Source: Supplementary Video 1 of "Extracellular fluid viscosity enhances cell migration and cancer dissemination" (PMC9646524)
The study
The authors change the viscosity of the culture medium, mainly by adding methylcellulose, and test how human cancer cells and other cells respond on flat surfaces, in narrow channels, in 3D spheroids and in animals.

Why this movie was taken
It is part of the spheroid assay. Spheroids of MDA-MB-231 human breast cancer cells were grown in Matrigel for about 10-15 days, freed from it, resuspended in medium of one of two viscosities and plated on collagen-I-coated wells. Imaging began 60 min after plating. Left panel: 0.77 cP, the baseline medium, close to water. Right panel: 8 cP, elevated viscosity. Each panel shows one spheroid. Transmitted-light time-lapse (10x Ph1 objective), greyscale, no fluorescent marker. The methods give one image every 20 min; the printed clock (h:m) runs from 00:00 to 09:00 over 28 frames. Scale bar 100 µm.

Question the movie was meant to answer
Do cells separate from the spheroid during the recording, when, and is there any difference between the two viscosities?

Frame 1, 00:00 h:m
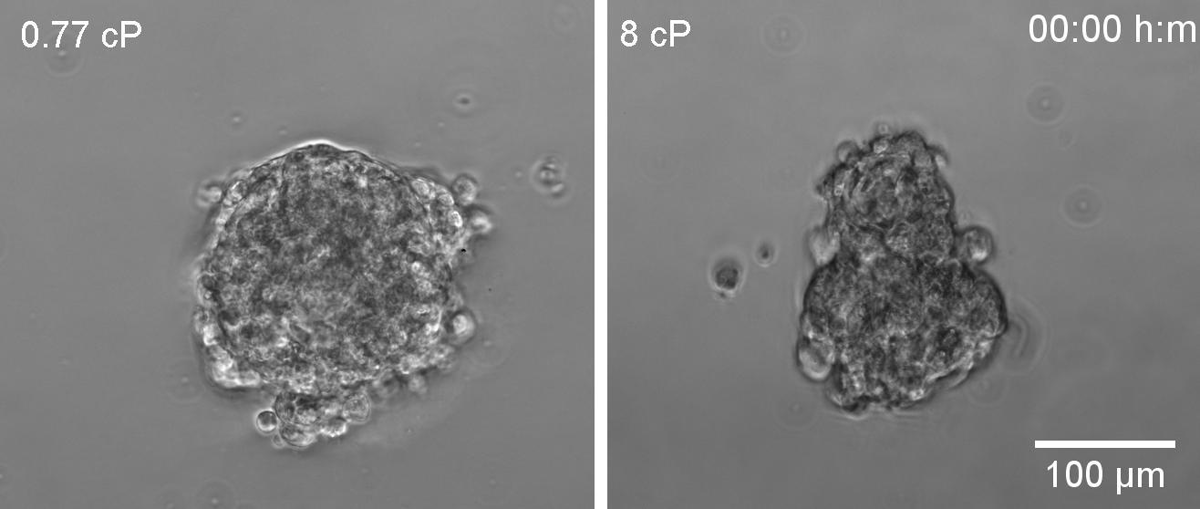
Each spheroid is a packed ball of MDA-MB-231 breast cancer cells, and the collagen I beneath it offers a route out. These cells are mesenchymal-like and known to have little E-cadherin, so their mutual adhesion is probably weak compared with that of an epithelium. To leave, a rim cell must grip collagen through integrins, push out an actin-driven protrusion, and pull with actomyosin until its contacts with neighbours give way. The experiment asks whether an extracellular fluid about ten times more viscous alters that balance. Thicker fluid might simply slow cells by drag, or it might load the membrane and cortex enough to change protrusion, adhesion and contractility.

At 60 min after plating, both spheroids are still cohesive. Rounded cells bulge from their margins, but none is clearly spread on the collagen, so adhesion appears to be at an early stage. The 0.77 cP spheroid is nearly round, about 185 µm across, with a small cluster attached at its lower edge; the 8 cP one is smaller and two-lobed, a difference that probably predates the recording. The few round bodies lying apart are already separate, so they cannot count as cells that left during filming.

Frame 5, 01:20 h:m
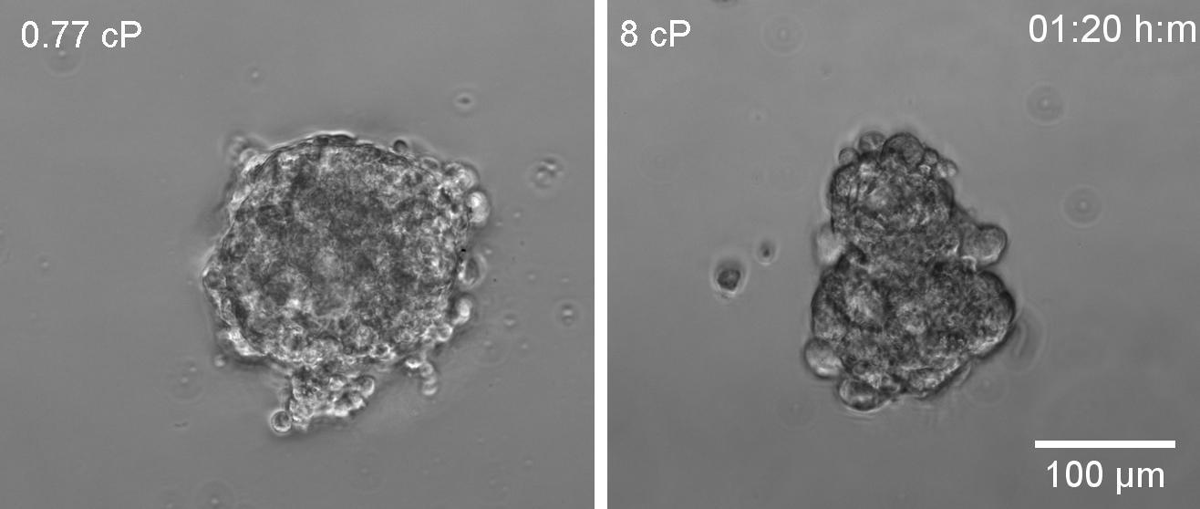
Neither spheroid has begun to shed cells onto the collagen; over these 80 min their cells mainly shift position within the aggregates. In 0.77 cP, the lower margin and its attached cluster move roughly 10-20 µm upward while nearby free debris stays put, so the spheroid itself is shifting, tilting or compacting. Its outline becomes more angular and rim cells change position. That suggests cortical contractility and cell rearrangement on a still loose anchorage, although passive rolling could contribute. Small, blurred particles appear around it, but none can be traced to a departing cell.

In 8 cP, the waist between the lobes is better defined and rounded cells stand out more at the margin, especially at the waist and lower edge. These cells may be loosening from their neighbours, or simply rounding or blebbing. They remain attached, with no clear flat protrusions on the collagen, so a viscosity effect on dissemination is not yet visible.

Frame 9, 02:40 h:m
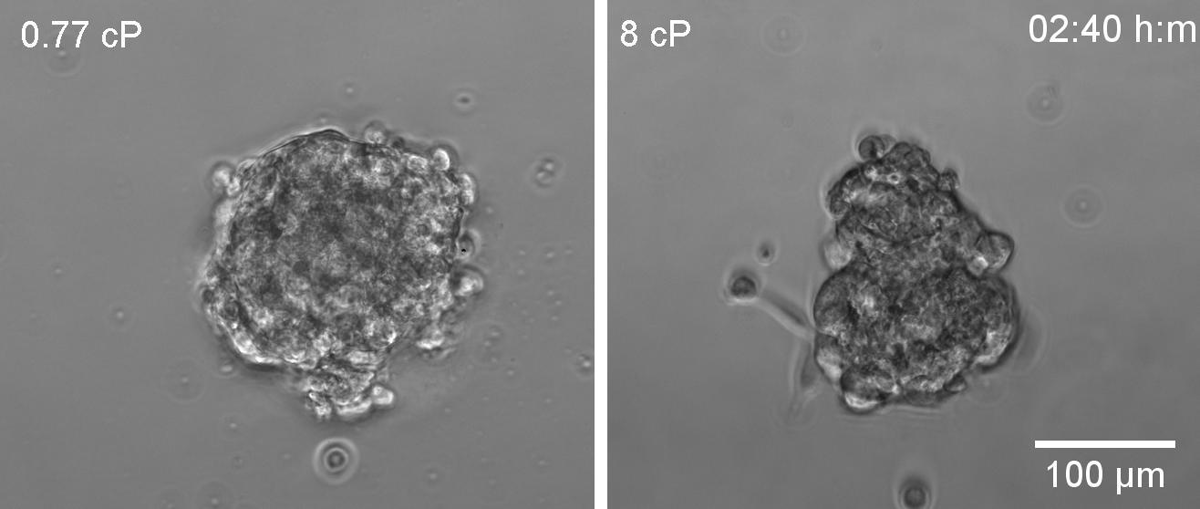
The 8 cP spheroid has begun engaging the collagen, with rim cells pushing out long, thin processes while their bodies stay in the aggregate. A spike on the lower lobe's flank, faint at 01:40, becomes by 02:20 a process about 50 µm long reaching the already separate round cell nearby. Another spike rises from the upper lobe's tip at 02:20 and is gone by 02:40, when an elongated form extends downward from the lower lobe. The round cell then shifts roughly 10 µm toward the spheroid while the smaller body beside it stays put, so the process, which grew out from the rim, may be adhering to it and pulling, which would fit actomyosin traction behind an actin-driven protrusion. None has separated; the round body that appears well below the spheroid at 02:20 has no visible link to it.

In 0.77 cP, the spheroid and its cluster turn about 10° counterclockwise, mostly between 01:40 and 02:00, so anchorage is still loose. The cluster is drawn closer to the main mass, and rim cells remain mostly rounded. A ringed, defocused body beneath it may be the round cell formerly at the cluster's tip, shed passively, or drifting debris; it does not show crawling. Earlier protrusion at 8 cP argues against simple slowing by drag, though this is one spheroid per condition.

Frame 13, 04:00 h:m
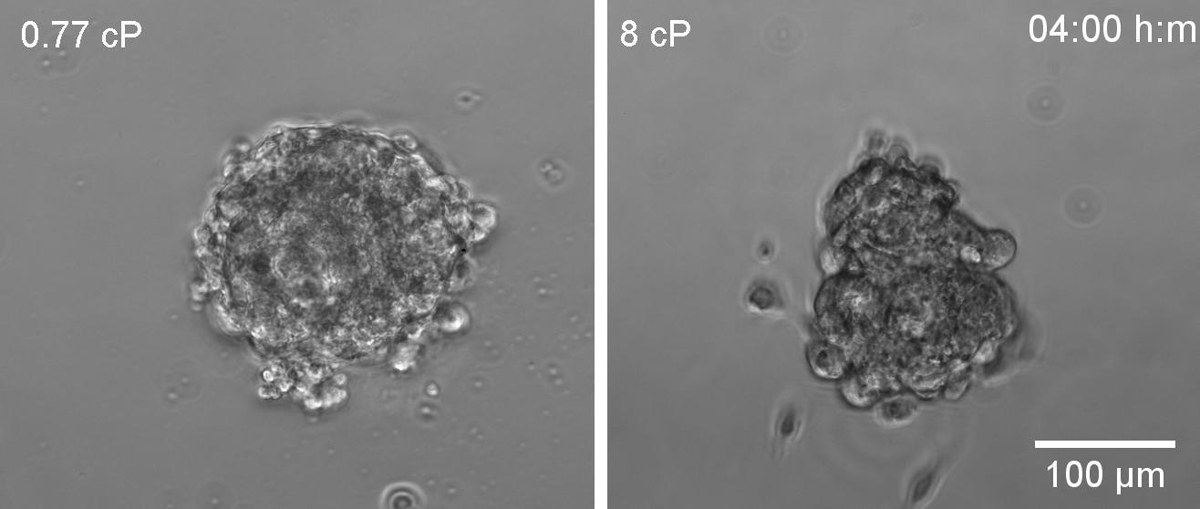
At 8 cP, the first cell has separated. The elongated cell reaching down from the lower lobe loses contact between 02:40 and 03:00, then lies as a spindle on the collagen some 30-45 µm from the rim. It stretches by 03:40 and shortens again with little net travel, so it is probably gripping through integrins and probing. The lower spindle at 04:00 is not a second escape: a separate round body lay there from 02:20 and has apparently just spread.

The round cell beside the spheroid shifts about 15 µm inward and becomes angular while the process joining it to the rim thins to a faint thread, still present at 04:00. Sustained tension on a rim cell's protrusion could draw it in, although its own crawling would look similar. The upper lobe's shoulder also extends a long process at 03:20-03:40 that largely withdraws by 04:00, and a small cell bulges below the lower margin without leaving. Rim cells are thus testing the collagen at several places before most can let go.

At 0.77 cP, rim cells, interior and cluster turn together by about 20° clockwise, reversing the earlier turn. A reversible turn fits weak anchorage, whether driven by collective motility or passive rolling. Small round bodies come loose nearby, but none spreads, and the ringed body's displacement looks like passive drift.

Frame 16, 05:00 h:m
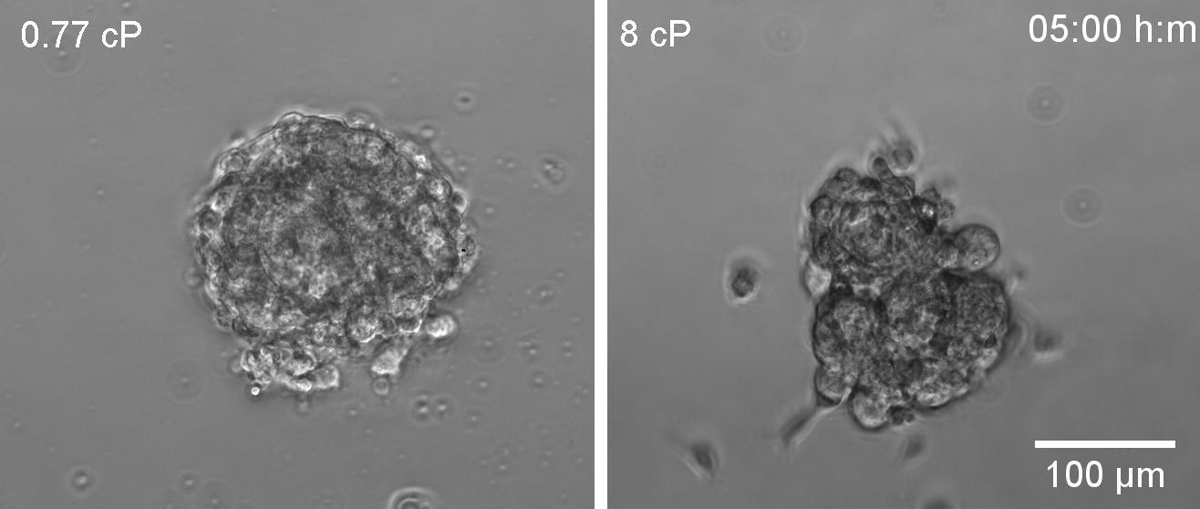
At 8 cP, dissemination has passed from first detachment to migration. The spindle by the lower lobe leans back toward the spheroid at 04:20, then moves outward, apparently ending about 65 µm from its 04:00 position. Behind it another elongated cell emerges, its body on the collagen and a thin tail still anchored to the rim at 05:00, which suggests its front grips and pulls while remaining adhesions resist rear release. Two further escapes are probable. A blurred cell on the opposite lower flank trails a process at 04:40 and is clear of the rim by 05:00. The cell bulging below the lower lobe elongates downward at 04:20-04:40 and lies apart at 05:00, leaving dark fragments at the margin. At the upper lobe's tip, rounded cells lift outward and a thin process appears beside one by 05:00.

The thread between the neighbouring round cell and the rim is last seen at 04:20. That cell then sends a process alongside the spheroid, over the place of the small separate body, which is no longer distinct; by 05:00 it has rounded up about 20 µm from its 04:20 position. It may have picked the body up or displaced it.

At 0.77 cP, rim cells and cluster continue their clockwise turn more slowly, rounded and attached, without traceable escape. The widening contrast argues further against drag dominating.

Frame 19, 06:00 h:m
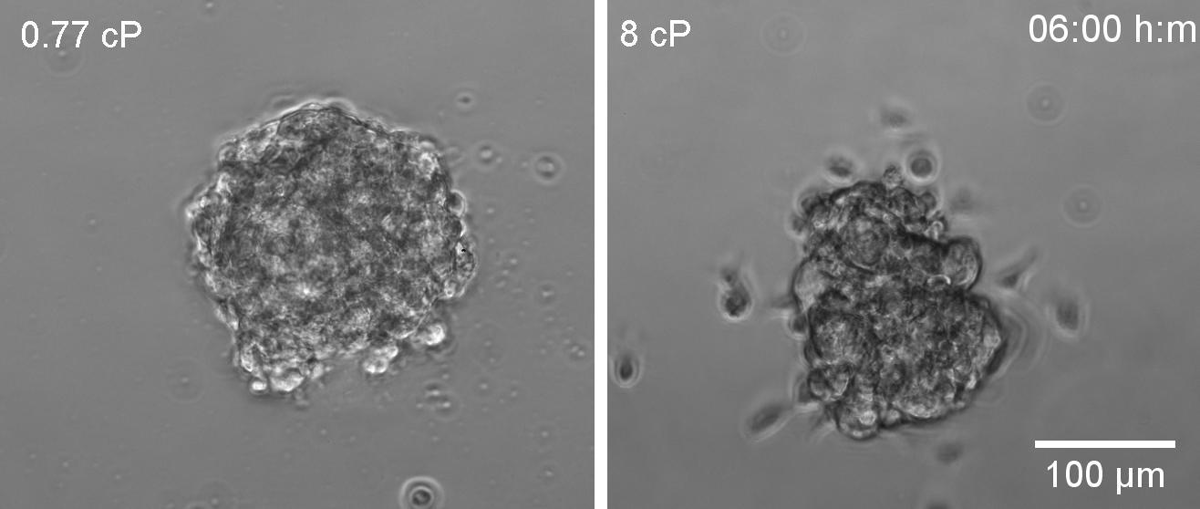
At 8 cP, escape spreads from the lower lobe to several sides of the spheroid. The protruding cell at the upper lobe's tip elongates at 05:20 and lies free by 05:40 as a blurred spindle, so it is probably gripping collagen below the focal plane; a second flattened body lies beside the upper lobe by 06:00. Rounded cells there still hang on in a short stack while the margin draws inward. A process on the lower lobe's outer shoulder, visible from 05:20, becomes a spindle lying apart at 06:00, and the blurred cell on that flank moves about 25 µm farther out. The cell that left the lower margin also stays on the collagen and moves along it.

The first escaper apparently travels about 80 µm, mostly after 05:20, if the compact cell at the field's edge is the same one. The elongated cell behind it stays tethered by its tail, drawing back by 05:40 and stretching again, so protrusion and traction alone do not guarantee release.

At 0.77 cP, the cluster merges more closely with the main mass as slow clockwise turning continues. From 05:20 a thin, curved edge appears just outside the rim opposite the cluster. It is probably the front of a flat lamella on the collagen, the first sign of spreading here, but cohesion still prevails, with no traceable escape.

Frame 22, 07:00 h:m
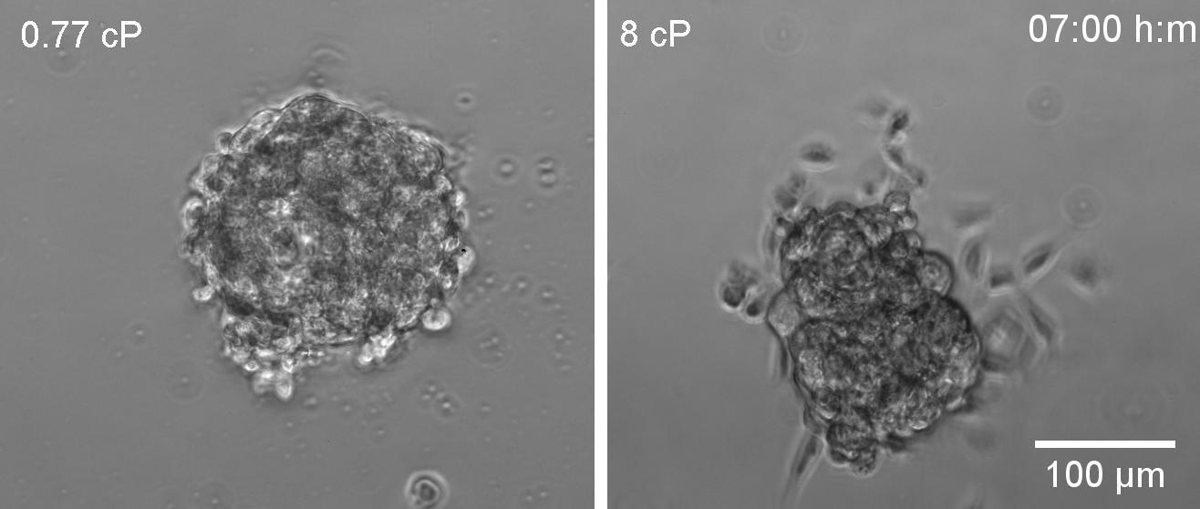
At 8 cP, escape becomes a multi-cell exodus, fastest after 06:20. On the flank beside the lobes' junction, two outlying cells at 06:00 become a loose group of about five elongated cells by 07:00, with a broader cell, probably spreading, against the lower lobe. Their soft focus fits cells on collagen below the spheroid's midplane. Above the upper lobe, the freed cells alternate between spindle and rounded shapes and several line up in a short chain by 07:00, supporting living, adherent cells rather than debris. More elongated cells emerge along the opposite flank from 06:40, one coming to lie beside the cell that was separate from the start.

The tethered cell draws back and rounds near the rim by 06:20; a long process then reaches downward nearby, from it or a neighbour. The whole spheroid shifts about 20 µm toward that side while background particles stay put. Traction by anchored rim cells could be towing it, though rolling remains possible.

At 0.77 cP, rim cells bulge as rounded beads, but beneath them spreading is under way. By 07:00 a curved lamella edge lies about 30 µm beyond the rim opposite the former cluster, with a granular patch behind it that may be the cell's body, and faint fringes show on one flank from 06:40. The spheroid has crept about 35 µm toward that lamella since the start, and clockwise turning is no longer clear. No cell has separated.

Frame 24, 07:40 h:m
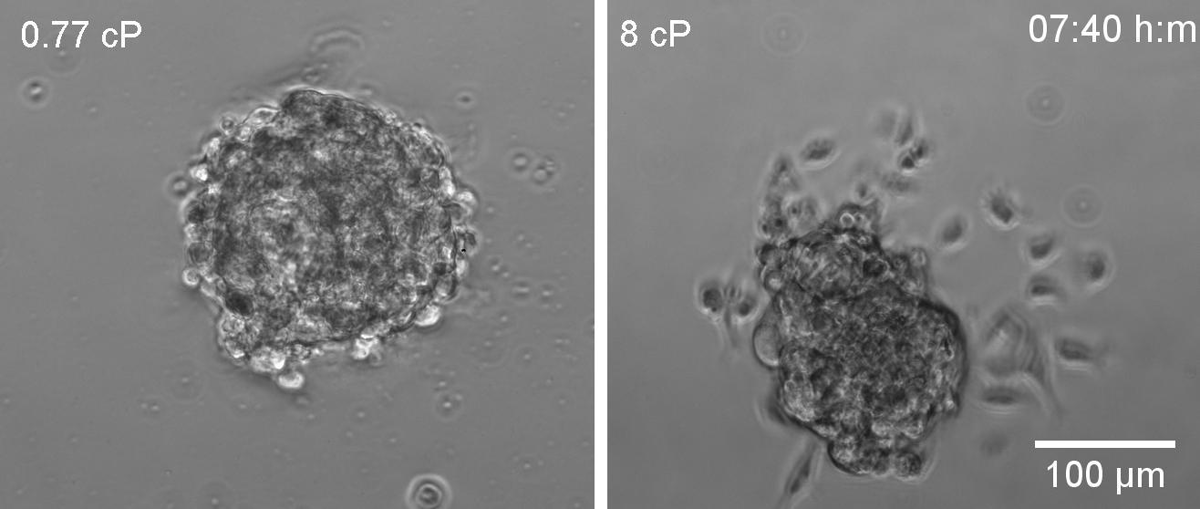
At 8 cP, the escaped cells now scatter from one another as well as from the spheroid. The loose group beside the lobes' junction opens into a spaced arc of single cells, many shortening from spindles into compact bodies by 07:40. They are probably cycling through protrusion, traction and rear retraction, and their weak mutual adhesion would let them part easily. The broad cell that touched the lower lobe stays put, spread on collagen, while the spheroid shifts about 10 µm away toward the opposite flank and exposes a gap. That separation therefore partly reflects movement of the mass, perhaps pulled by anchored rim cells.

On that opposite flank, the small outlying group moves about 15-20 µm outward. More cells emerge in a short column from the upper lobe, which becomes smaller and flatter as its waist blurs; cell loss, spreading and tilting could all contribute.

At 0.77 cP, the visible rim cells stay rounded and attached, but the lamella opposite the former cluster widens to about 35 µm and its front advances roughly 10 µm, with granular material behind it. A cell is probably spreading out from under the spheroid while remaining connected to it. Fringes on one flank persist. These cells can therefore make broad protrusions at low viscosity, yet none has released. The body appearing far from the spheroid drifts in from outside the field, so it is not an escape.

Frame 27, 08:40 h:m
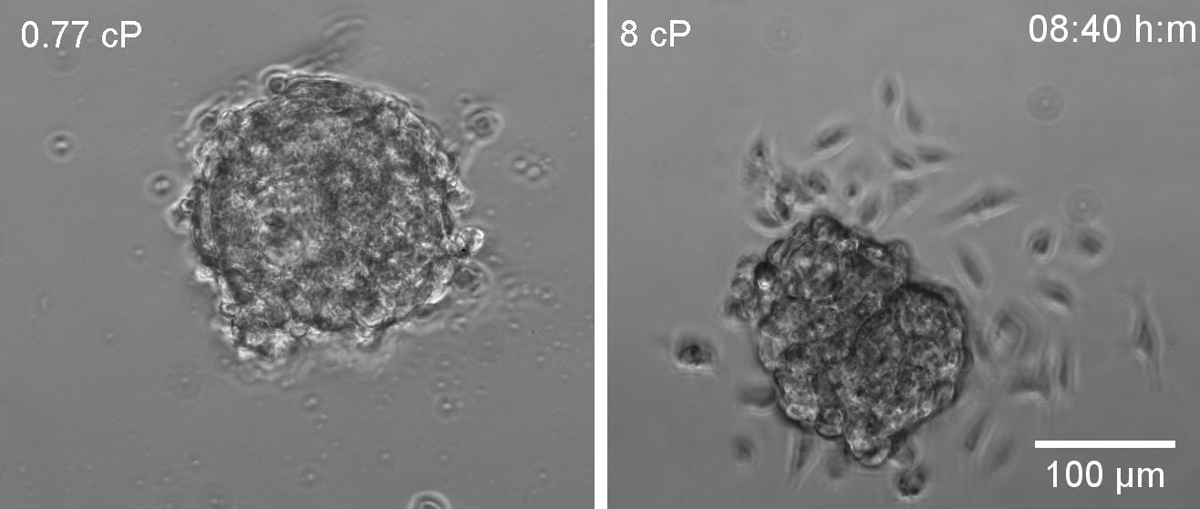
At 8 cP, escapers keep dispersing while the spheroid supplies more. The short column leaving the upper lobe largely breaks free by 08:00; some of its cells stay close to the rim while others beyond stretch into spindles by 08:40. The outermost cell beside the lower lobe advances roughly 45 µm, spread at 08:00, compact at 08:20 and elongated at 08:40. This supports repeated protrusion, traction and rear retraction. New bodies below the lower lobe are probably further departures.

The cleft between lobes sharpens again by 08:40, so part of the upper lobe's apparent shrinkage was probably tilt. A large smooth bulge on its flank subsides by 08:20-08:40, perhaps a retracting bleb or a shifting swollen cell.

At 0.77 cP, spreading reaches more of the base. The lamella opposite the former cluster persists, lamella-like edges form on the lower flank by 08:00, and fringes appear below by 08:20. A round body appears beside one flank at 08:20, where fringes had been visible, and by 08:40 a thin edge runs from it back to the rim. It may be a cell body moving into its own protrusion, or a loose cell that has just settled there. The spheroid shifts another 10 µm and its rim beads become less prominent, as anchoring and flattening would produce, though focus also changes. Cells now grip the collagen, but no clear gap shows one crawling away.

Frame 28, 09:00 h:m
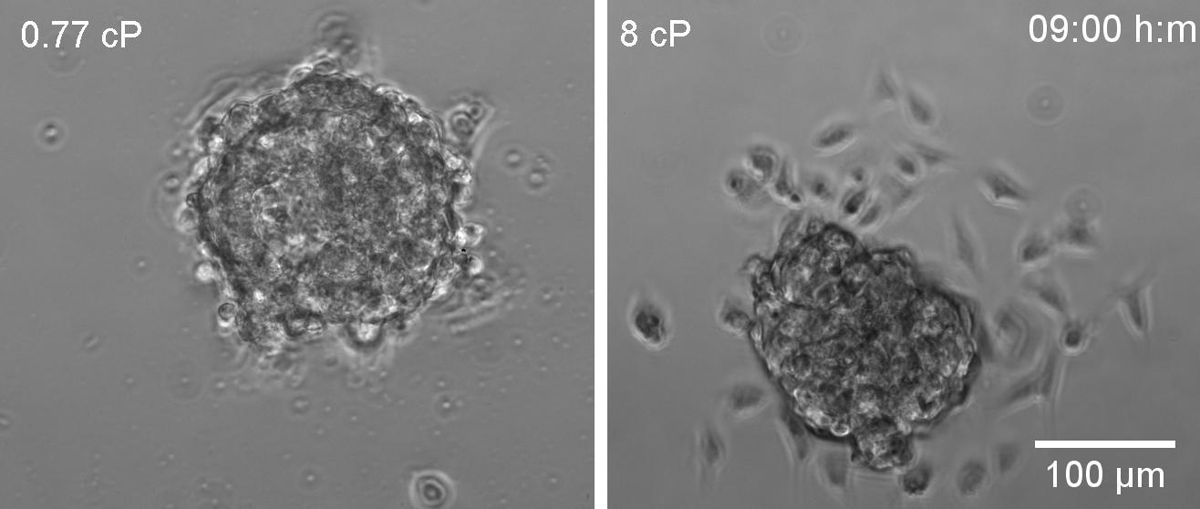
At 8 cP, dissemination is still under way when recording ends: roughly two dozen or more separate cells surround the spheroid, and many are still changing shape. The outlying cell on the flank, probably the one that lay apart from the start, moves about 35 µm farther out. A long spindle beyond the upper lobe shortens into a compact body, which fits rear retraction. The rounded bulge on that lobe's flank largely disappears, leaving one body just off the margin, perhaps a late departure. The cleft blurs again, so tilt or focus still affects the outline.

At 0.77 cP, rim beads become prominent again, while fringes of spreading cells now show around much of the base. On one flank a rounded body sits within a triangular, flat extension on the collagen. These cells have attached and protruded, but no cell clearly crawls free; the large round body below remains round without spreading.

First detachment came near 03:00 and exodus after about 06:00, only at 8 cP; spreading at 0.77 cP began at about 05:20 and had not ended in release. Other work links raised viscosity to Arp2/3-dependent actin remodelling, NHE1-dependent swelling, TRPV4 calcium entry and RhoA/ROCK contractility (reviewed in PMC13565556), none visible here. With one spheroid each, differing in size and shape, the comparison is illustrative.

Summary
A rim cell leaves its spheroid when grip on collagen and traction from actin protrusion and actomyosin overcome its hold on neighbours. MDA-MB-231 cells lack classical cadherins (PMC2656544), so attachment to collagen probably helps set the timing. At 00:00 both spheroids were cohesive with rounded rims. At 8 cP, long processes appeared by 02:20-02:40 and the first cell separated near 03:00. Cells left from the lower margin and flank by 05:00 and from the upper lobe by 05:40, some others held back by tethered tails, and after about 06:20 many left within an hour. Escapers elongated, shortened and dispersed singly; roughly two dozen or more surrounded the spheroid at 09:00. At 0.77 cP, rim cells bulged and rearranged and the attached cluster merged with the main mass. A thin lamella appeared outside the rim at about 05:20, reached some 30 µm out by 07:00, and fringes showed around much of the base by 09:00, without clear release. Thicker fluid therefore did not simply slow these cells. In other work MDA-MB-231 cells also migrated faster at 11 than at 0.77 cP (PMC13308595), and an Arp2/3-NHE1-TRPV4-RhoA/ROCK cascade is proposed (PMC13565556), but no molecule is visible here.

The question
Yes, cells separate at 8 cP. The first is apart at 03:00, several are by 05:00-06:00, many by 07:00-07:40, and departures continue to 09:00. At 0.77 cP I could trace no cell crawling free; loose round bodies there drift or never clearly spread. The frames at 02:40, 06:00, 07:40 and 09:00 show the contrast best. The movie answers clearly whether and when cells leave these two spheroids, but only partly whether viscosity is the cause. There is one spheroid per condition, they differ in size and shape, and defocus makes counts approximate. Dissemination at 0.77 cP may be delayed rather than absent, since its cells are spreading on collagen for the last three to four hours.

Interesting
Both spheroids travel about 50 µm while fixed reference marks stay put. The 8 cP one moves mostly after 06:00, away from its largest group of escapers; the 0.77 cP one creeps throughout, toward the side where its first lamella forms. Whole-spheroid movement therefore does not require escape. Anchored rim cells may tow the mass, or it may roll or tilt; traction force microscopy with confocal imaging of the base, with and without blebbistatin, would test it.

At 0.77 cP, the delay from first visible lamella to release is at least 3 h 40 min; at 8 cP, the first process and first separation are about an hour apart. Viscosity might act on release as well as on protrusion, though these may be different kinds of protrusion and a spheroid's size could matter too. Tracking labelled rim cells in many size-matched spheroids would separate protrusion, attachment and release times.

The 0.77 cP spheroid first turns about 10° counterclockwise, mostly at 01:40-02:00, then about 30° clockwise from 02:40 to 06:00, fastest before 04:00. The reversal argues against a steady programmed rotation and fits loose anchorage, with turning slowing as attachment grows. Whether cell motility or passive rolling drives it is uncertain; 3D nuclear tracking with actomyosin inhibition would distinguish them.

